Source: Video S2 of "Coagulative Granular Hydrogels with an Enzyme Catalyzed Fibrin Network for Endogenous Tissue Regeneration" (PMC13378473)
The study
The authors make injectable hydrogels from packed gelatin methacryloyl (GelMA) microgels with thrombin bound to their surface, an enzyme that converts fibrinogen to fibrin, and test them in vitro, in zebrafish and in mice.

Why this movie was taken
It is live imaging of one Tg(fli1:EGFP) zebrafish, injected close to the pericardial cavity at 2 days post fertilization with microgels under 100 µm in diameter. Green is EGFP in vascular endothelial cells; orange-red is the rhodamine-tagged microgels. The text does not say whether this fish received thrombin-functionalized or plain microgels. The fish was anaesthetised and embedded on its side in agarose. Single view, 10X objective, ZEISS Celldiscoverer 7. Imaging was every 20 min over 24 h; the methods say the videos were "cropped between 7–8 hpi" (hours post-injection), so the exact span shown is unclear. No clock is printed. Scale bar 100 µm. No anatomical structures are labelled.

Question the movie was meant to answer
What do the host's endothelial cells do near the injected microgels over time, if anything?

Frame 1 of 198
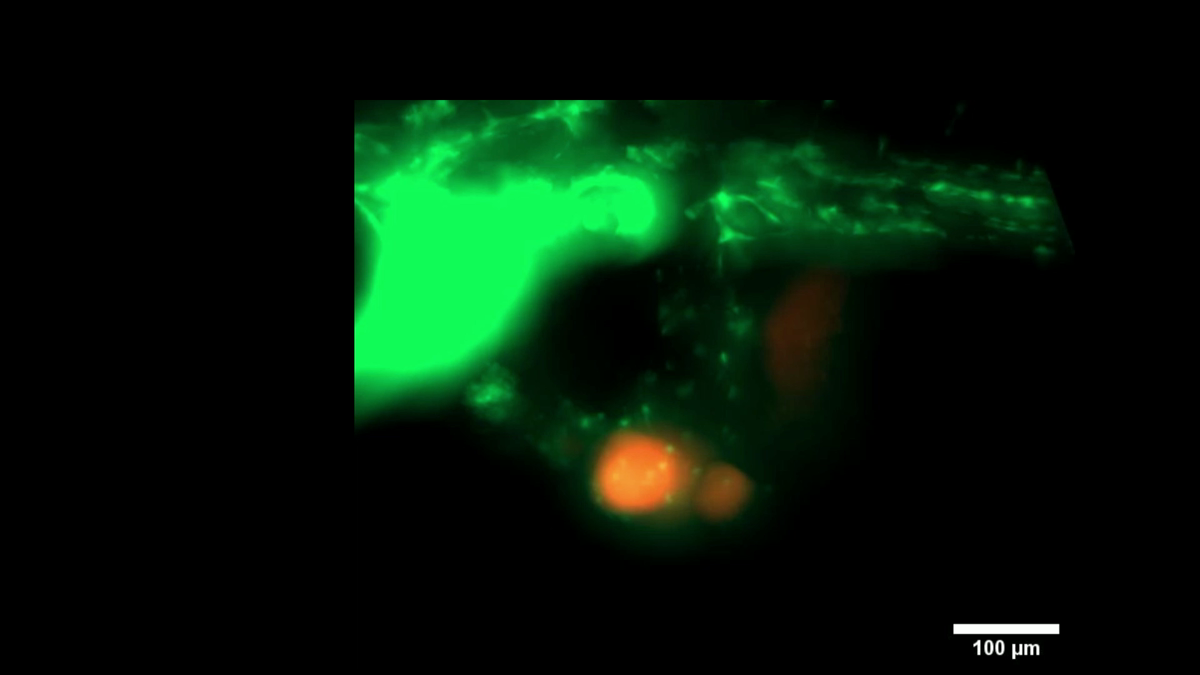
Endothelial cells line the blood vessels and heart of this two-day-old zebrafish, and fli1:EGFP makes them visible. At this age vessels are still growing: in zebrafish generally, endothelial cells sprout, migrate and connect in response to signals such as VEGF, and the common cardinal vein spreads over the yolk near the heart. The experiment asks whether these cells respond to GelMA microgels placed beside the pericardial cavity. Thrombin, if present, could convert any available fibrinogen to fibrin, a matrix that supports cell migration, but this fish's microgel type is unknown.

At the start, the trunk already holds elongated, branched endothelial structures, while the tissue near the microgels holds only scattered EGFP-positive spots and one looser cluster, with no continuous vessel reaching the gels. The saturated anterior region probably combines head, pharyngeal and heart-region signal; fli1:EGFP also marks some neural crest derivatives, so not all of it need be endothelium. Two rounded microgels, roughly 75 and 50 µm across, lie ventrally, and a dimmer, elongated rhodamine-positive mass sits beneath the trunk, probably out of focus. Spots about the size of cells or smaller overlap the larger microgel, but a single view cannot tell whether they touch it, and some could be fli1-positive blood cells or fragments.

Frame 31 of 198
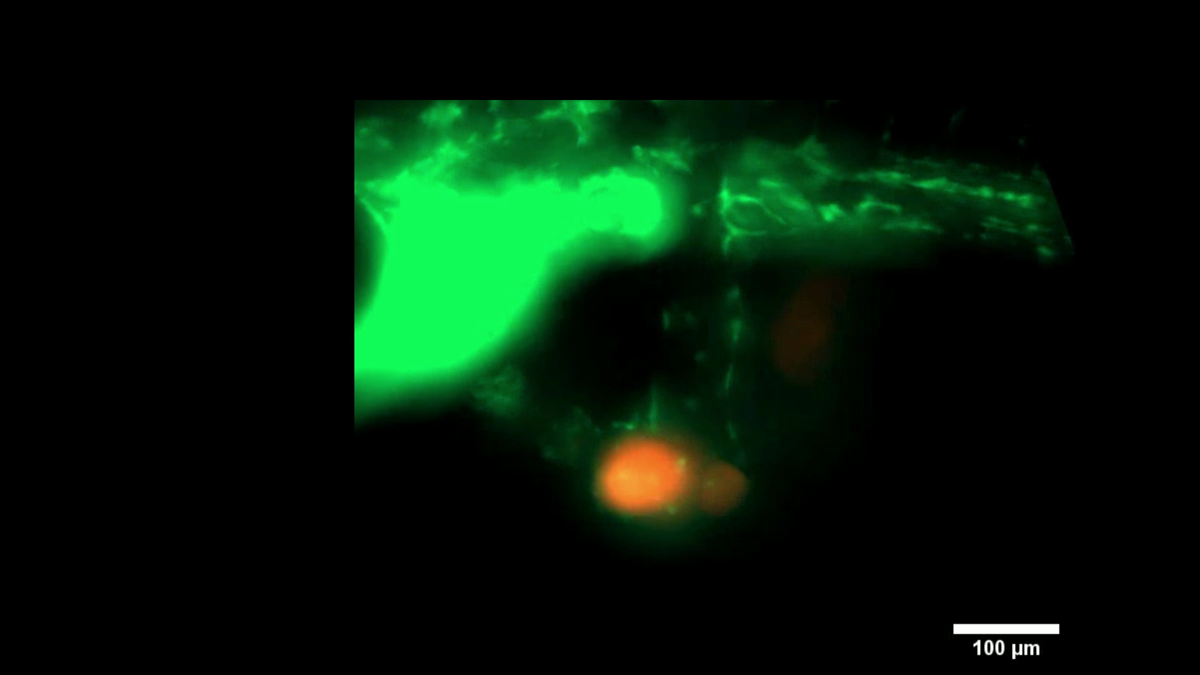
Endothelial cells between the trunk and the microgels are organising from scattered spots into oriented strands. Below the branched trunk vessel, spots that already formed a loose column lengthen along its axis and fall into line, gradually at first and more clearly later. They now form a broken file of streaks nearly 200 µm long, ending near the smaller microgel. A second process, about 40 µm long, has formed above the larger gel from spots that came into line there. Elongation and alignment like this fit endothelial cells migrating or joining end to end.

The file's gaps mean a perfused vessel is not shown. Attraction by the gels is possible, but the position also suits the common cardinal vein, which remodels here in normal development; without a control fish I cannot separate the two. Most spots over the larger gel fade, so nothing shows cells accumulating on or entering it, though cells leaving focus would look the same.

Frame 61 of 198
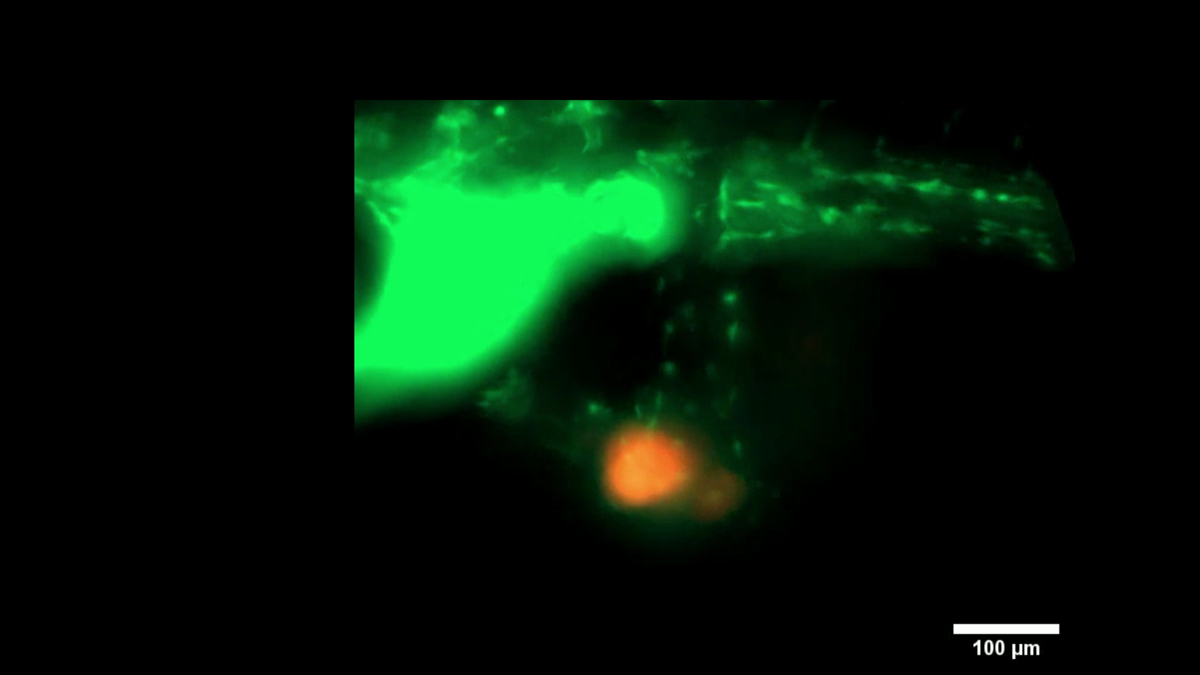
The endothelial strand below the trunk does not join into a vessel here: its cells shorten, round up and leave wider gaps. The upper two members become compact, bright spots, while the two lower streaks contract to short beads lying more than 10 µm farther ventrally, so the file is broken but still traceable. The process above the larger microgel also shrinks early and gives way to short streaks at the gel's upper edge. This tempers my earlier reading of progressive organisation; the elongation was temporary, or parts of the strand have left focus.

Nearer the heart, EGFP-positive spots along the edge of the dark space now stand out as a curved row running down toward the larger gel. Some of its members were already there among the scattered spots, so the row becomes clearer rather than arriving as a new stream of cells; a brighter lower spot is the main late addition. It may be another part of the remodelling common cardinal vein, with cells moving or coming into focus. Tissue movement is likely, since the two gels shift differently by about 10 µm and the trunk loop loses its outline. The deeper gel mass fades while the other gels persist, so defocus is likelier than degradation. Short streaks overlapping the larger gel do not establish invasion.

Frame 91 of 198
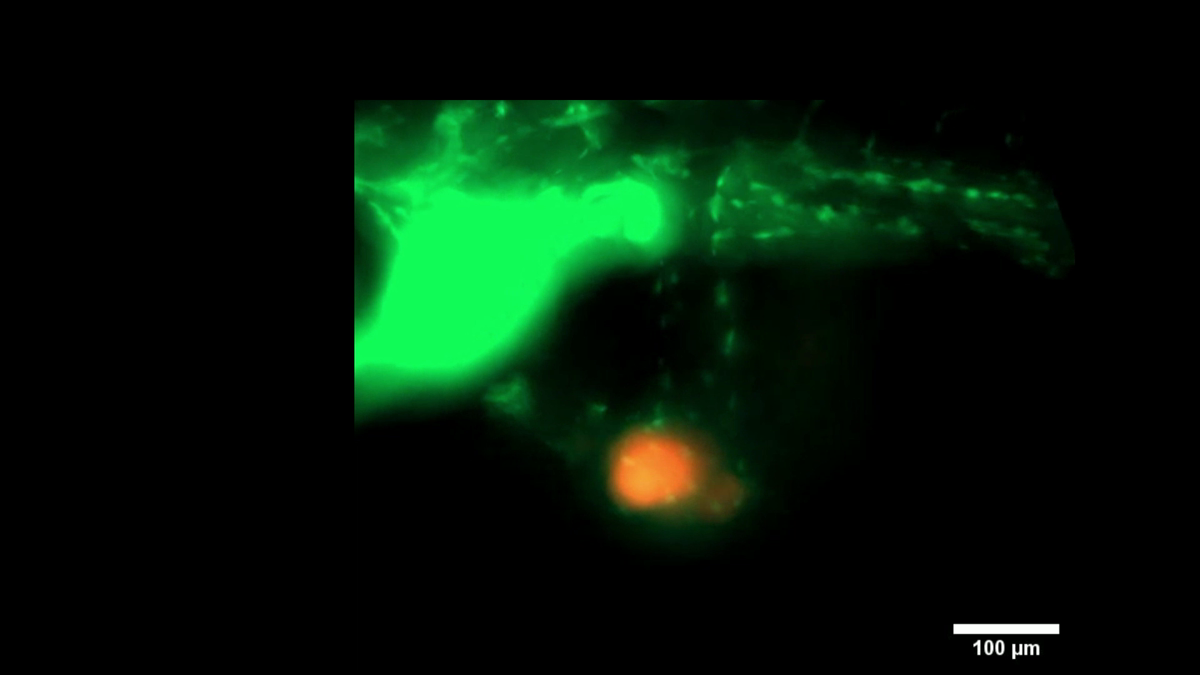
The endothelial cells below the trunk are stretching out again instead of continuing to round up. The two rounded cells lengthen along the old file's axis, and the lower one ends roughly 7 µm farther from its partner, on the ventral side, more than shared drift with the trunk explains. This suggests active shape change or migration, so the rounding I took as breakdown was reversible. The lower file remains faint, with no continuous vessel.

Near the larger microgel, a thin EGFP-positive process briefly extends about 40 µm to its upper edge, then shortens, leaving a compact bright spot there. This resembles a cell probing and retracting, or one cell moving through focus; contact is unproven, as is entry for spots overlapping the gel. The boundary row breaks into fainter, smaller spots, so it shows no sustained recruitment.

The cluster beside the heart region switches between streaked and rounded shapes without a trend, possibly beating endocardium sampled at different phases. The larger gel shifts several micrometres toward the smaller one, implying tissue movement.

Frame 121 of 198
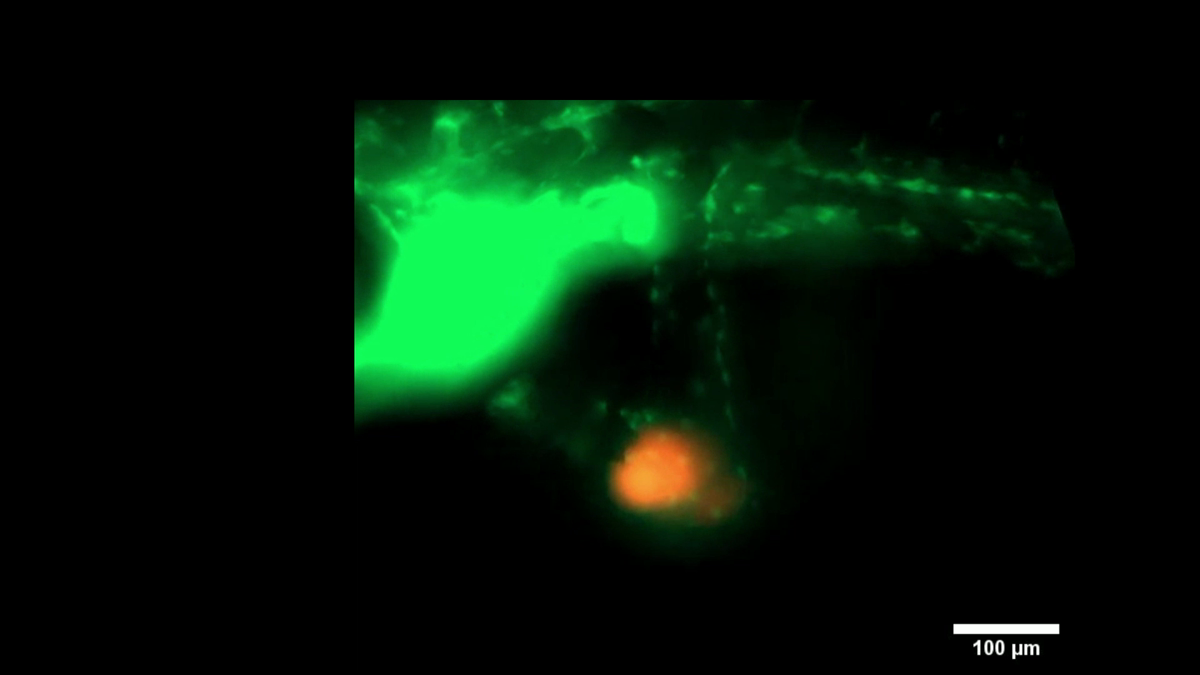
The endothelial cells below the trunk re-form a thin, nearly continuous file instead of two separate stretched cells. The upper cell is replaced early by smaller streaks, then the faint lower streaks join them, until a beaded line about 150 µm long runs from the trunk vessel toward the smaller microgel. This fits cells lengthening end to end along a lasting path, perhaps the remodelling common cardinal vein. It weakens my reading that the strand failed to mature, though no lumen or flow is shown.

At the larger gel, the spot on its upper edge gives way to a cluster about 30 µm wide on the heart-facing side, which is still there at the end of the interval. Directly beneath it the gel's margin loses its smooth outline: a notch opens and deepens, with the rhodamine there falling to about a third while the gel's centre stays as bright. The place suggests a link between these cells and the gel's surface, such as local erosion or deformation, but fli1 does not identify them as endothelium, and an unlabelled cell lying over the edge, for instance a pigment cell, would look similar. The trunk shifts headward by several micrometres meanwhile, so tilt may add to it. The boundary row shortens to its upper part, arguing against a steady stream of cells reaching the gel along it.

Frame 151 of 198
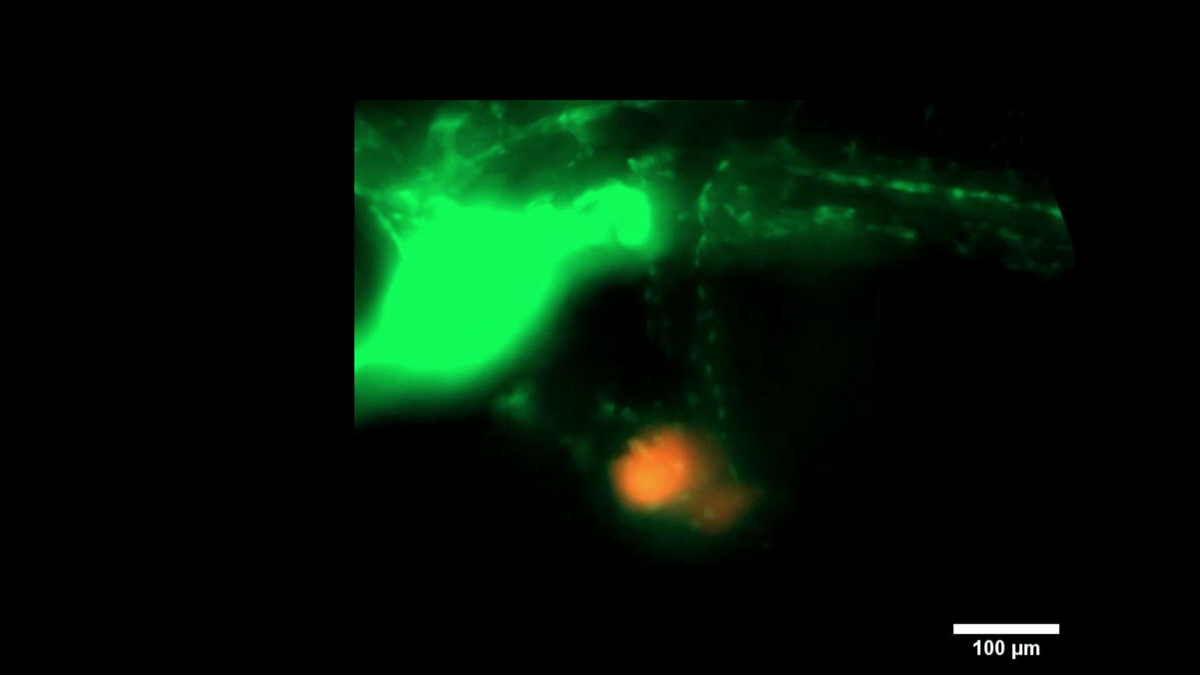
The endothelial cells keep the file from trunk vessel to smaller microgel in place, so it now looks like a lasting structure rather than a passing alignment. Its beads stay in line and join more closely to the trunk loop above, while its lower end meets the smaller gel's upper edge in projection. Upper and lower beads alike shift headward by about 8 µm, step by step and in the same direction as the trunk loop. The file therefore travels with the tissue around it rather than growing toward the gels, which do not follow it headward by that much.

The boundary row regains faint lower spots and bends toward this file. The pair might mark opposite edges of the common cardinal vein, which would favour normal remodelling over attraction to the gel, though no lumen or flow is visible.

The cluster beside the larger gel does not last: it spreads into separate spots, so stable recruitment is unsupported. The notch in that gel nevertheless keeps deepening and extends along the dorsal margin, and the brightly labelled area shrinks by a further 13% or so. Loss of gel continues after the cluster disperses, or something is covering a growing part of it. Streaks overlap the notch, but could lie above it. The smaller gel becomes clearer and more elongated, by displacement, deformation or refocusing.

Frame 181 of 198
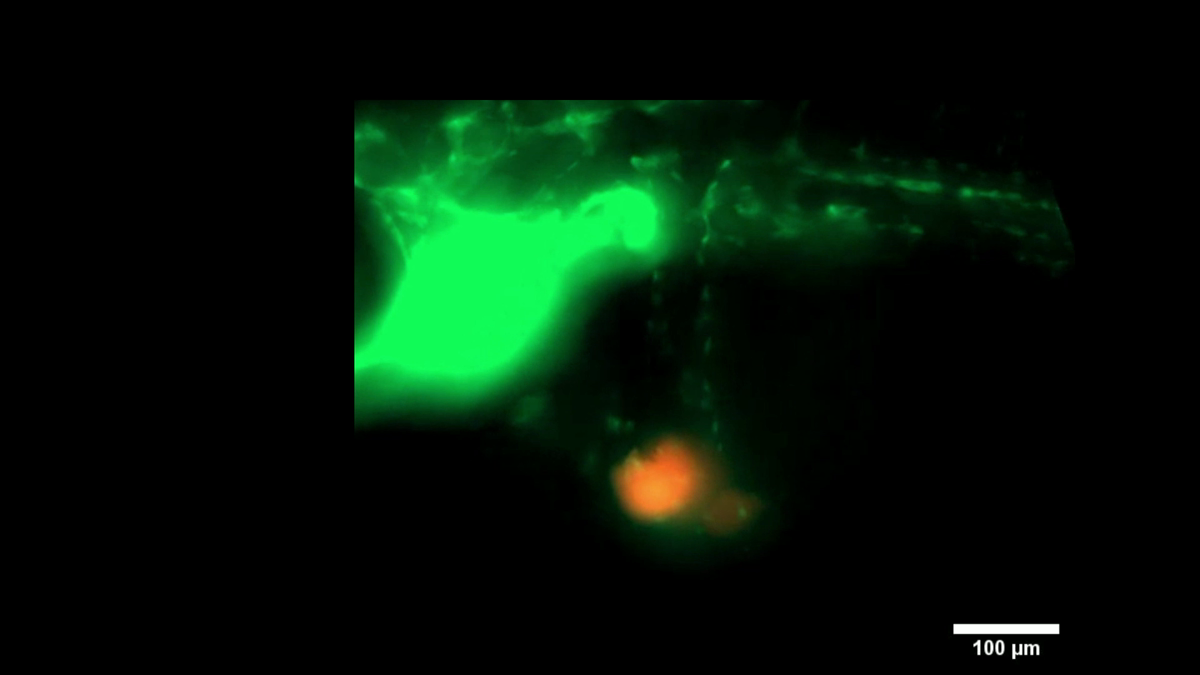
The endothelial file below the trunk keeps its upper course but loses its reach to the smaller microgel. Its lower beads, which had slanted tailward to the gel's edge, disappear mid-interval, and the remaining line runs straighter and ends roughly 40 µm short. Cells may have retracted or left focus. Because the lower file moves slightly headward while the trunk and larger gel shift several micrometres tailward or ventrally, tissue tilt or local remodelling could also explain the change. The earlier meeting in projection therefore gives no support for a stable attachment to the gel.

The boundary row persists at nearly unchanged spacing from this file. The two may still be margins of the common cardinal vein, but the narrowing I suggested is not visible here.

An EGFP-positive spot becomes distinct over the smaller gel late and remains. It could be a cell on its surface or one above it. The larger gel keeps its notched margin, with no accumulating endothelial cluster, so sustained recruitment or invasion remains unproven.

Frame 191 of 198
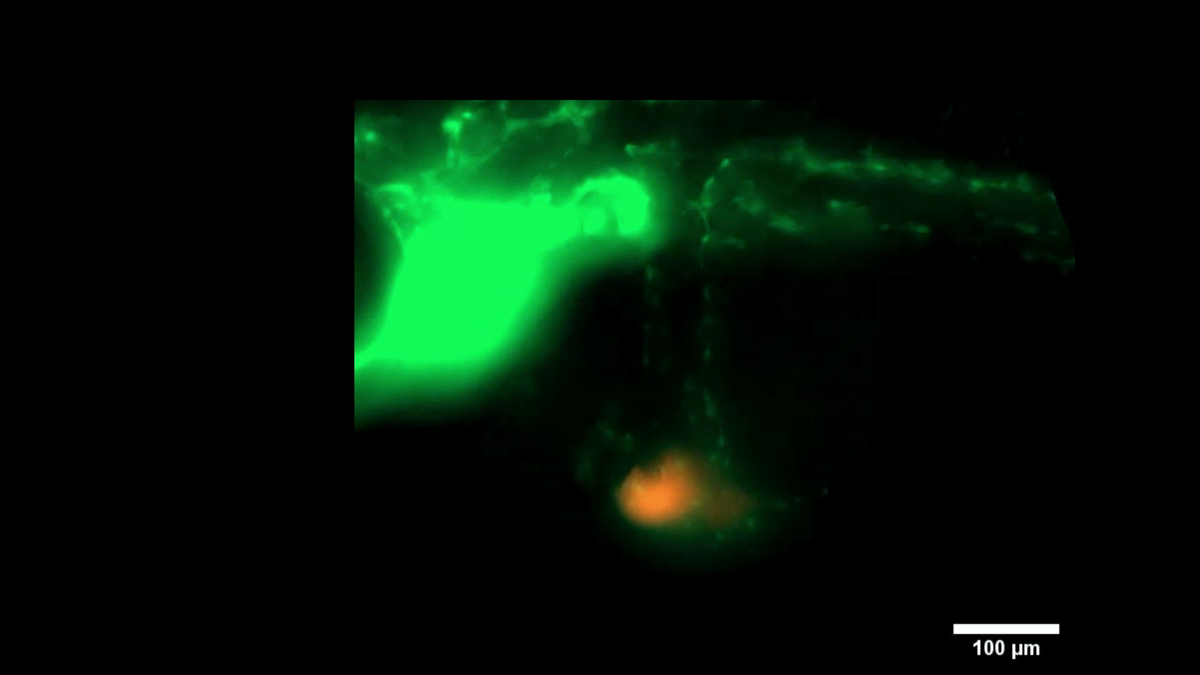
The endothelial file again reaches toward the smaller microgel, while several EGFP-positive spots appear around that gel's tailward and ventral sides. All of this comes in one step between two exposures, the largest change in the movie, in which the head moves relative to the gels and the cluster beside the heart region drops from view. A tilt or a new focal plane probably explains much of it. The file's upper end barely moves, but its middle and lower beads lie about 10 µm farther ventrally, as they would if the tissue carrying them were stretched or tilted. The new spots could be migrating endothelial cells, but the smaller gel dims at the same time, so a changed focal plane may have revealed them. The distinct spot I placed on this gel is no longer recognisable, which weakens the case for an attached cell.

The larger gel loses about 40% of its brightly labelled area, mostly from its dorsal side, where the notch has become a wide bite; its ventral edge moves only a few micrometres. So sudden a loss is more likely tilt, defocus or cover than erosion alone. The boundary row lengthens ventrally and moves headward, widening its gap from the file by roughly 10 µm. If these are opposite margins of the common cardinal vein, the vein is not steadily narrowing. The cluster beside the larger gel loosens into separate spots, so durable recruitment remains unsupported.

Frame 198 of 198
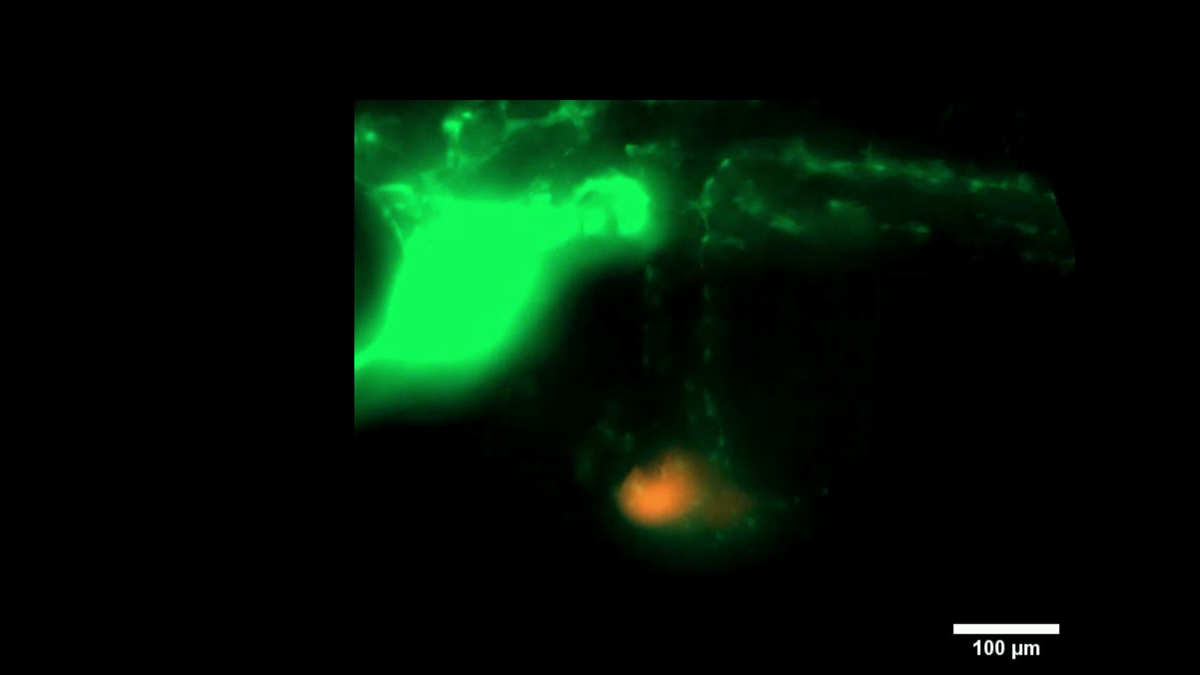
The endothelial cells cannot be followed over this last interval, because these frames repeat one exposure: the file, the boundary row, the spots around both microgels and even the heart-region signal are identical. The stillness is therefore no evidence that the cells have settled.

The movie ends with a beaded endothelial file reaching from the trunk vessel to about the smaller gel's upper edge in projection, and a second, shorter row nearer the heart. The file has repeatedly faded and returned along nearly the same path, which suits a lasting structure, perhaps a margin of the common cardinal vein, drifting in and out of focus while some cells change shape. Endothelial cells thus lie close to the gels, but attraction, attachment, invasion and a perfused vessel all remain undemonstrated. Separating a gel response from normal remodelling would need uninjected and plain-gel controls, plus optical sections.

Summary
Endothelial cells line vessels and remodel them by migrating, changing shape and joining. The 198 frames hold only 20 different exposures, each repeated for about ten frames; at one every 20 min they span about 6.3 h, so each note up to frame 181 rests on three new images. At frame 1, the tissue between trunk and microgels held mostly scattered EGFP-positive spots, including a loose column below the trunk vessel and a few spots nearer the heart. By frame 31 the column had become elongated streaks; by frame 61 it was a broken file of rounded beads, and the spots nearer the heart stood out as a second row. The file was nearly continuous by frame 121, lost its lower reach by frame 181 and nearly regained it by frame 191. Its upper part ended about 25 µm headward of its frame-61 position, in the same direction as the trunk vessel. The two rows lay about 65 µm apart at frame 61, 47 µm at 181 and 57 µm at 191, so the narrowing was partly undone. They may be margins of the remodelling common cardinal vein, seen through changing tilt and focus. The larger gel lost much of its dorsal, heart-facing side from about frame 101 onward.

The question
The movie answers this partly. It shows endothelial-like cells near the gels throughout, and an ordered file replacing scattered spots (frames 1, 31 and 121). In projection, the file reaches the smaller gel around frames 121–161, falls short at 171–181 and comes close again at 191–198. From 121 to 151 its upper and lower beads move headward together, with the trunk, rather than toward the gels. Spots and short processes near the larger gel come and go (61–121), including a cluster at the place where its margin begins to notch (101–121), and new spots surround the smaller gel late (191–198). None shows sustained accumulation, attachment, invasion or a perfused vessel. Attraction to the gels cannot be separated from normal vein development or focus changes, and the unknown gel type prevents any conclusion about thrombin.

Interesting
1. The paired rows could be opposite walls of the common cardinal vein, which drains trunk, head and yolk into the heart (PMC2685470), placed where the trunk vessel turns ventrally. I am moderately confident. Optical sections with a red-blood-cell reporter or intravascular dye in a colour distinct from rhodamine would reveal a lumen and flow, and uninjected siblings would show normal remodelling.

2. The larger gel's brightly labelled area falls by about a quarter from frame 1 to 181, as a notch opens at 101–121 and spreads dorsally, then by a further 40% in the single step to 191, when tilt or focus also changes. In the paper's other zebrafish movie, of a second fish, one gel likewise shrinks from its heart-facing side to a crescent with small labelled pieces beside it. The repeat makes a chance dent less likely. Cells or proteases may erode the gel, or a pigment cell may spread over it; neither movie separates these. My confidence in erosion is low to moderate. Brightfield and confocal imaging, macrophage and neutrophil reporters, and protease inhibition would distinguish them.

3. The cluster beside the heart region shifts about 35 µm tailward by frame 181 and is no longer distinct from 191. Growth or pericardial swelling may carry it, or its cells may disperse. The larger gel gives little support for shared movement, because much of its apparent shift is loss of signal on one side. Confidence in shared tissue movement is low. Nuclear endothelial tracking, heart-gated imaging and a tissue landmark would test it.

